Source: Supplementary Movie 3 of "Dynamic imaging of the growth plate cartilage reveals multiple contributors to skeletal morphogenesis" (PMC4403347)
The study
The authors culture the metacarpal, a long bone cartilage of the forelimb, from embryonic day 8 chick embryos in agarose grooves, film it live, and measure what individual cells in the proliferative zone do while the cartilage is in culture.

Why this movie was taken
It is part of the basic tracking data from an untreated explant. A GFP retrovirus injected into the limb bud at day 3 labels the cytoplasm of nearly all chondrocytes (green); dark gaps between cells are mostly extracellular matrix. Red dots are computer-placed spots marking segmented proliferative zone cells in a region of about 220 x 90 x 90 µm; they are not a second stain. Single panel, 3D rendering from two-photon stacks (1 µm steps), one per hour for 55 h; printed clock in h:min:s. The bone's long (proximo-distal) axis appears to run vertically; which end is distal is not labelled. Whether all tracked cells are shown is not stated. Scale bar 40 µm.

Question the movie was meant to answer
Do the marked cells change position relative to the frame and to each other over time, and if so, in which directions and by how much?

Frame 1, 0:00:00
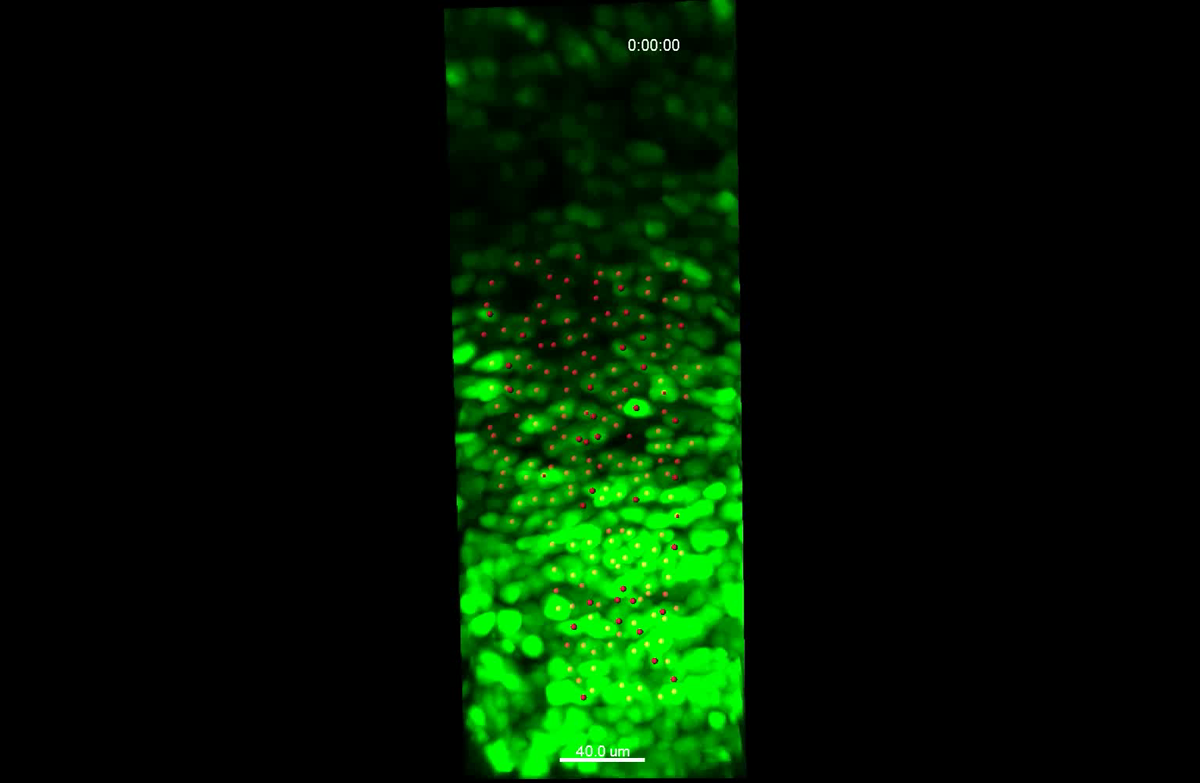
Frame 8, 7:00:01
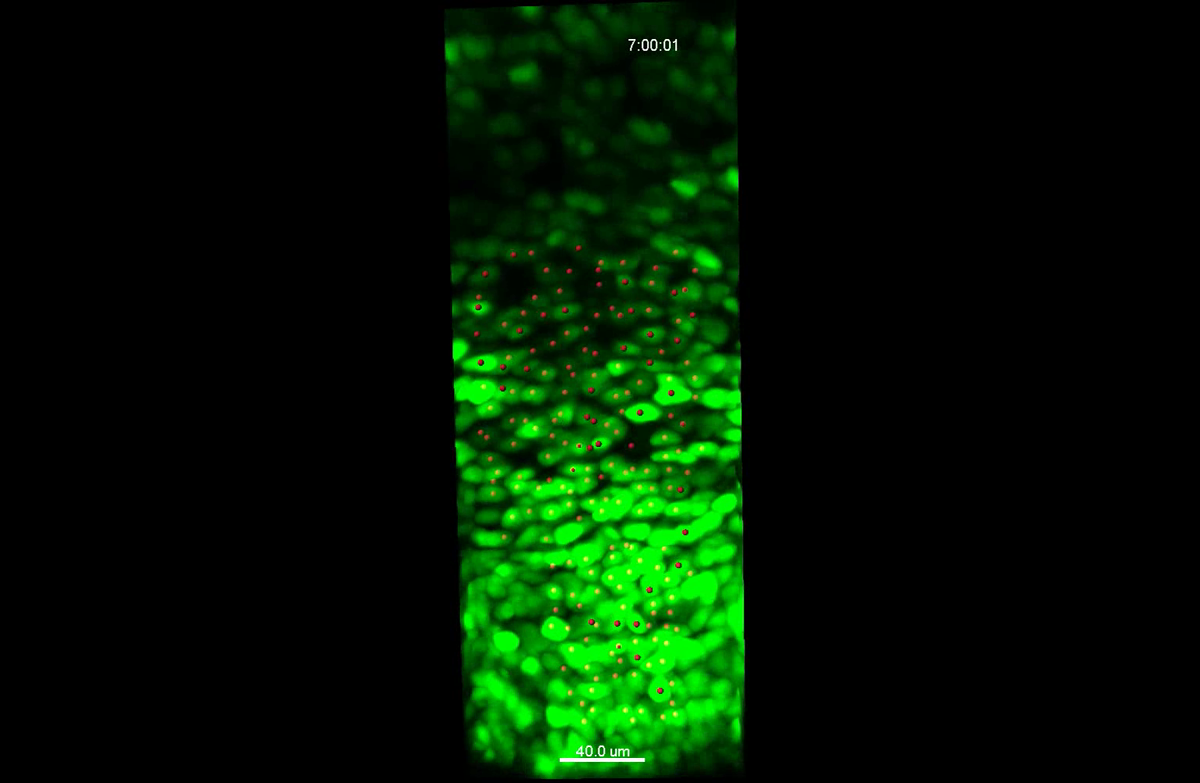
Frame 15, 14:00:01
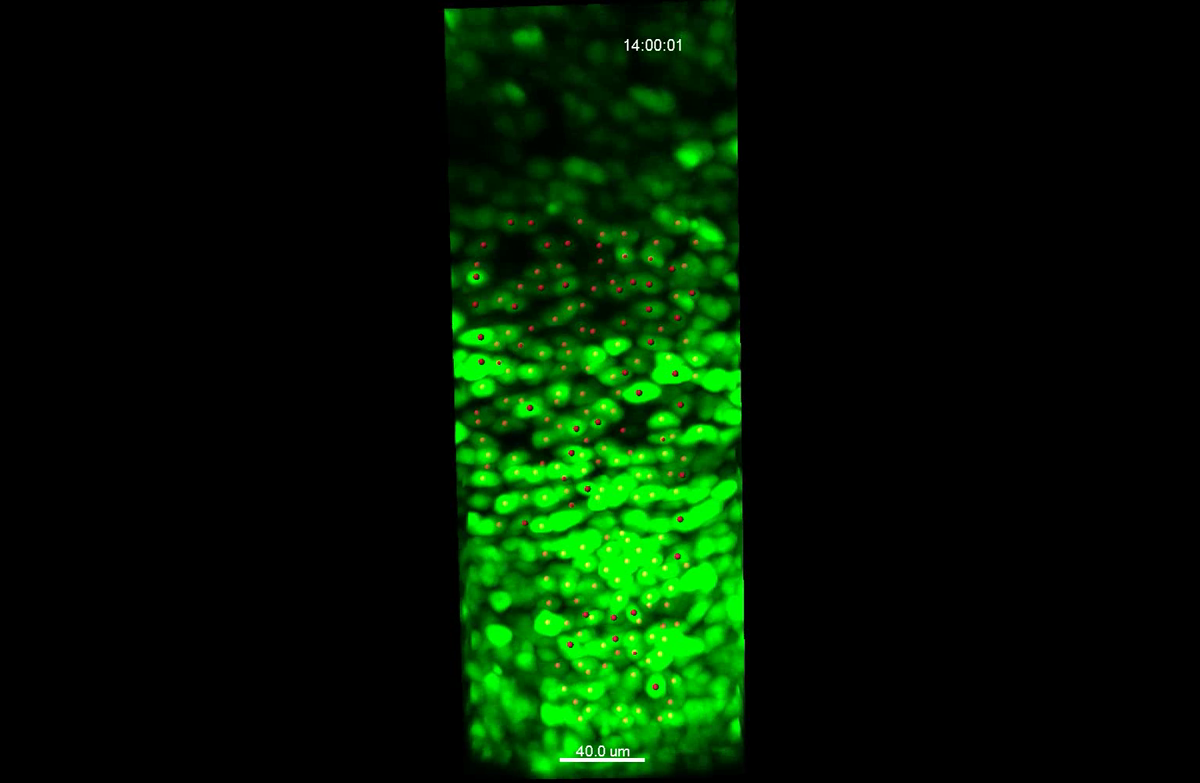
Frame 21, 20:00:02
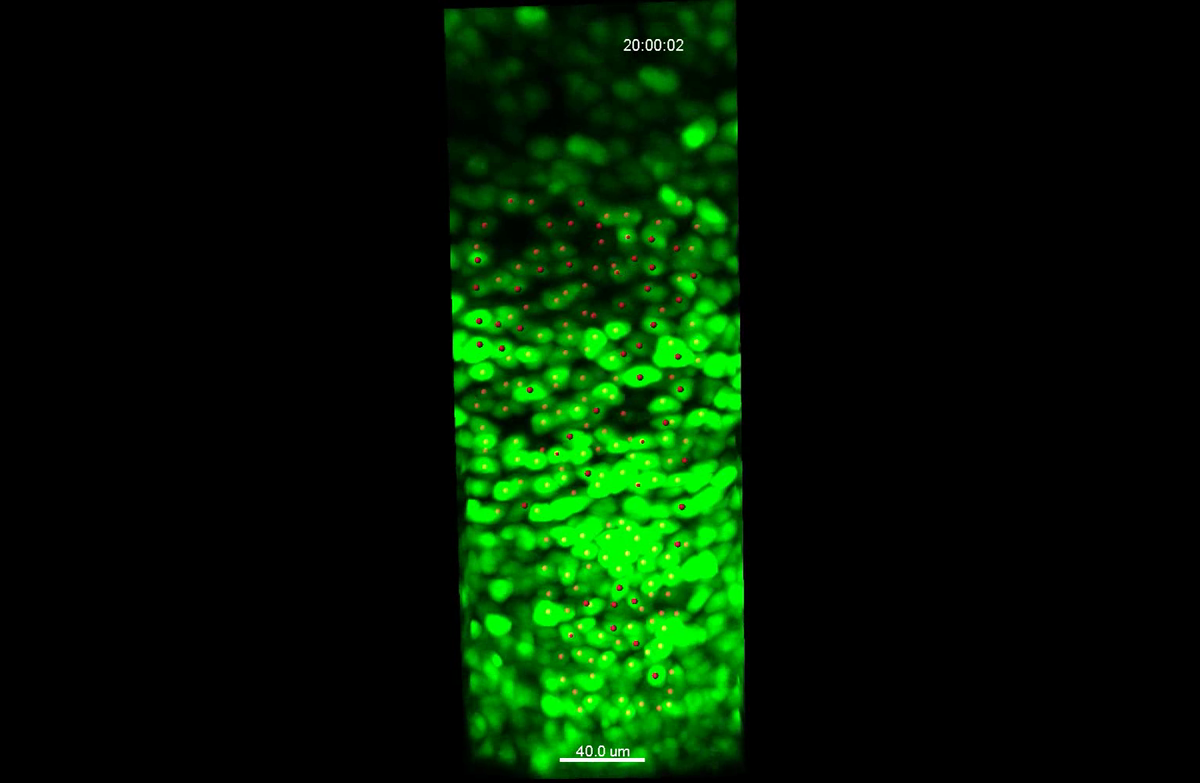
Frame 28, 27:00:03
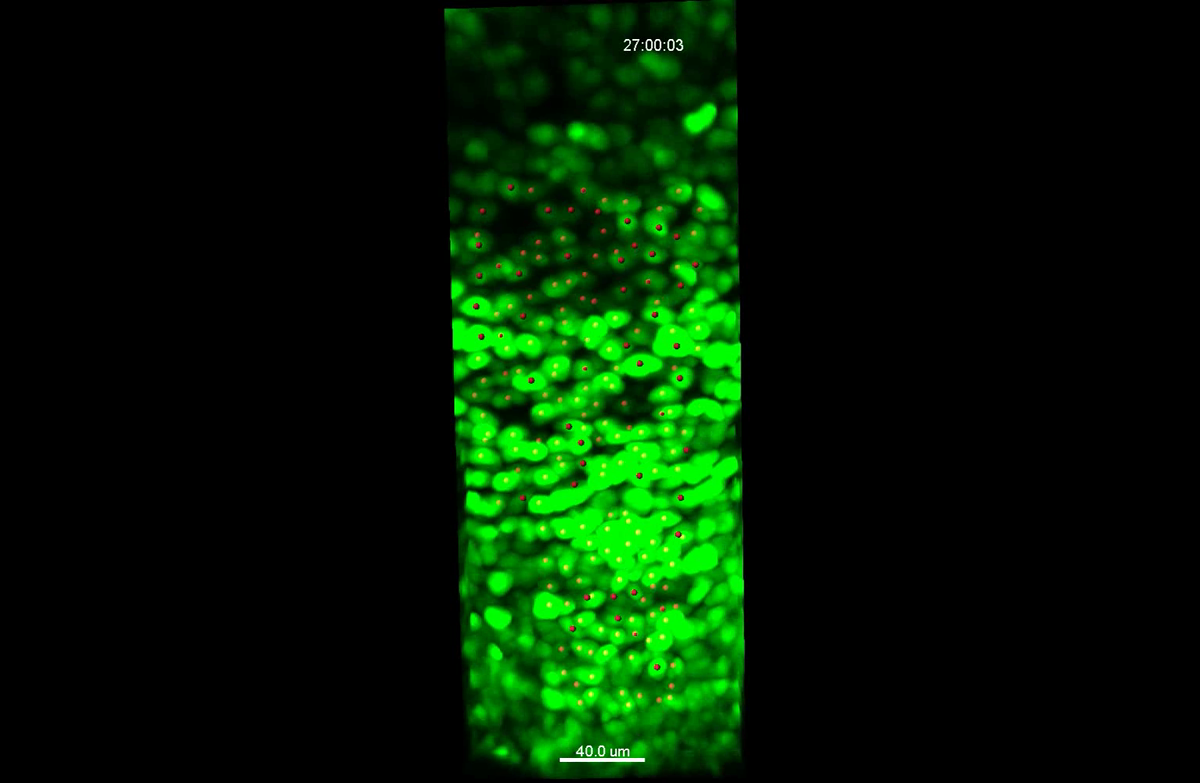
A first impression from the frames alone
A dimming front moves through the same tracked chondrocytes while the mid-zone brightens. At 0 h the tracked cells at the bright end sit in almost uniformly bright tissue. Dimming starts outside them, and by about 44-55 h roughly the last third of the marked cells lie in dim tissue, while mid-zone and dim-end cells have brightened. The boundary moves relative to the cells, so drift alone does not carry it. A few round, strongly GFP-expressing cells inside the dimmed region stay saturated, which argues against simple bleaching or uniform loss of light, although saturation could hide partial loss. Possible causes (inference) are GFP dilution in enlarging cells as they approach hypertrophy, provirus silencing or reduced translation with maturation, stress spreading from the explant end, or a slow depth change that exposes different cells. If it is biological, the retroviral reporter may be revealing a maturation front.

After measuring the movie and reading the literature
Dimming cartilage cells lie in one depth slice
In one cultured bone, tracked cartilage cells near the shaft lose green signal over two days, but other cells at the same position along the bone and at other depths stay bright, so the apparent front along the bone is probably a depth-dependent change seen in an oblique slice, whose cause is unknown.

What is missing comes first: the movies are projections, so GFP could not be measured against each cell's depth or volume, and no viability or maturation marker exists. The cause of the dimming is untested, and everything below rests on one explant.

The change itself is real in the pixels. Of 36 tracked proximal cells, 24 dimmed, 4 brightened and 8 did neither, while 70 of 84 distal and mid cells brightened. The 9 of 28 proximal cells that never saturate also fell, from 211 to 116. The front crosses cells only between about 14 and 34 h, takes in 36-37 of 141 cells, then stays with the same cells, with mild recovery after 50 h. It is not a steadily advancing wave.

The most telling test is depth. Movie 3 registers to Movie 2, one of three depth sections of this explant; Movie 1 shows its full thickness. In one matched stem window the section fell from 164 to 62, while full-thickness brightness went only from 195 to 187 and its saturated fraction rose, with sharp flat chondrocytes visible. Fig. 1h, at about 29 h, shows the section lying deep under the loop but at the outer surface of the stem, crossed by an oblique bright band. A depth-dependent change would then look like a front along the bone. I put this at 0.65.

Several results limit that reading. Correlation between section and full thickness rose clearly in 3 of 6 axial bands but fell clearly in only 1, and was flat in the next. Movie 1 is saturated and hides dim cells. Contrast within the dim section rose rather than fell, and sharp bright spindle cells lie beside the dim ones, so blur or shading is not the whole story. Real loss in outer stem cells, through bleaching, handling, perichondrial change or outside-in maturation, remains open.

A front across whole levels of the bone is not supported, although the dim end does adjoin the average Ihh border. Dilution is unlikely on stretch alone, 1.28 against 1.34. One cryosection of unknown depth shows no obvious proximal loss.

There is no independent repeat: quail nuclei decline distally instead. The parts of the paper read do not plot or discuss GFP intensity; Figs 3 and 5 and Supplementary Figs 4-5 were not viewed. The nearest other paper opened, a mouse explant study, mentions no such front in the passages seen. The modest lesson is not to read GFP brightness here as cell state without correcting for depth.

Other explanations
1. Maturation front across a whole level of the bone, 0.1. For: the tracked range (235-455 µm) ends near the average Ihh border (465 µm, SD 37). Against: bright cells persist at that level in Movie 1; the front stalls after 34 h and partly recovers; one post-imaging cryosection, depth unknown, shows no obvious proximal loss.
2. Real loss confined to outer stem chondrocytes (stress, handling, perichondrial change, or outside-in maturation), 0.35, compatible with the kept claim. For: contrast is kept, not blurred; spindle cells and a bright patch appear on the stem. Against: no marker, no second explant.
3. Depth-graded bleaching of the outer stem, 0.25, also compatible. Against: 70 of 84 other cells brighten, and superficial loop cells in Movie 1 also brighten in the first 20 h, although they later decline slightly.
4. Uniform bleaching, <0.05.
5. Dilution by enlargement, <0.1. Local y stretch is 1.28 (1.24-1.31) in the dimming zone against 1.34 (1.31-1.36) in the brightening distal zone. Cell volume was not measured.
6. Shift or tilt in z, 0.15. Tracked cells move mostly within about 10-20 µm in z, with a small positive offset proximally (Fig. 2d), so a small tilt is not excluded.
7. Display saturation: rejected by the 9 of 28 never-saturated cells.
Rivals 2, 3 and 6 are possible causes of the depth-specific change, so these figures overlap.

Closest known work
Nearest paper opened besides the source: PMC6037772 (keyword passages only). Same: two-photon time-lapse of growth plate in a cultured long bone with ubiquitous GFP. Differs: mouse ulna, CAG-EGFP transgene, 6-18 h; exposed and unexposed plates look alike, and the passages seen report no dimming front. Source PMC4403347 (read in parts): same explant and movies, no intensity analysis found. PMC10444880 and PMC7181680: seen in search only, not opened (bone explant time-lapse; cytoplasm density in fixed chondrocytes). What is left as new: only the description that one depth section loses GFP at the stem while full-thickness brightness holds; no new biology is established. Searches cover titles and abstracts only.

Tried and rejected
- Saturation as sole cause: rejected.
- Uniform bleaching or a gain step: rejected.
- Extra local stretch (dilution): not supported.
- Blur or scatter as the whole cause: disfavoured, since contrast in the stem section rose.
- Replication in quail: not seen; around dots, the distal quarter fell 73.5 to 53 and the proximal quarter 54 to 51.5 (one-photon, nuclear reporter, 17 h).
- Not done: depth and volume per cell (impossible from projections), a shuffled control for the Movie 1 correlations (the 0.03-0.05 in distal bands at 0 h is only an informal floor), hand-checking of links, and quail Movie 7 (five-movie limit).

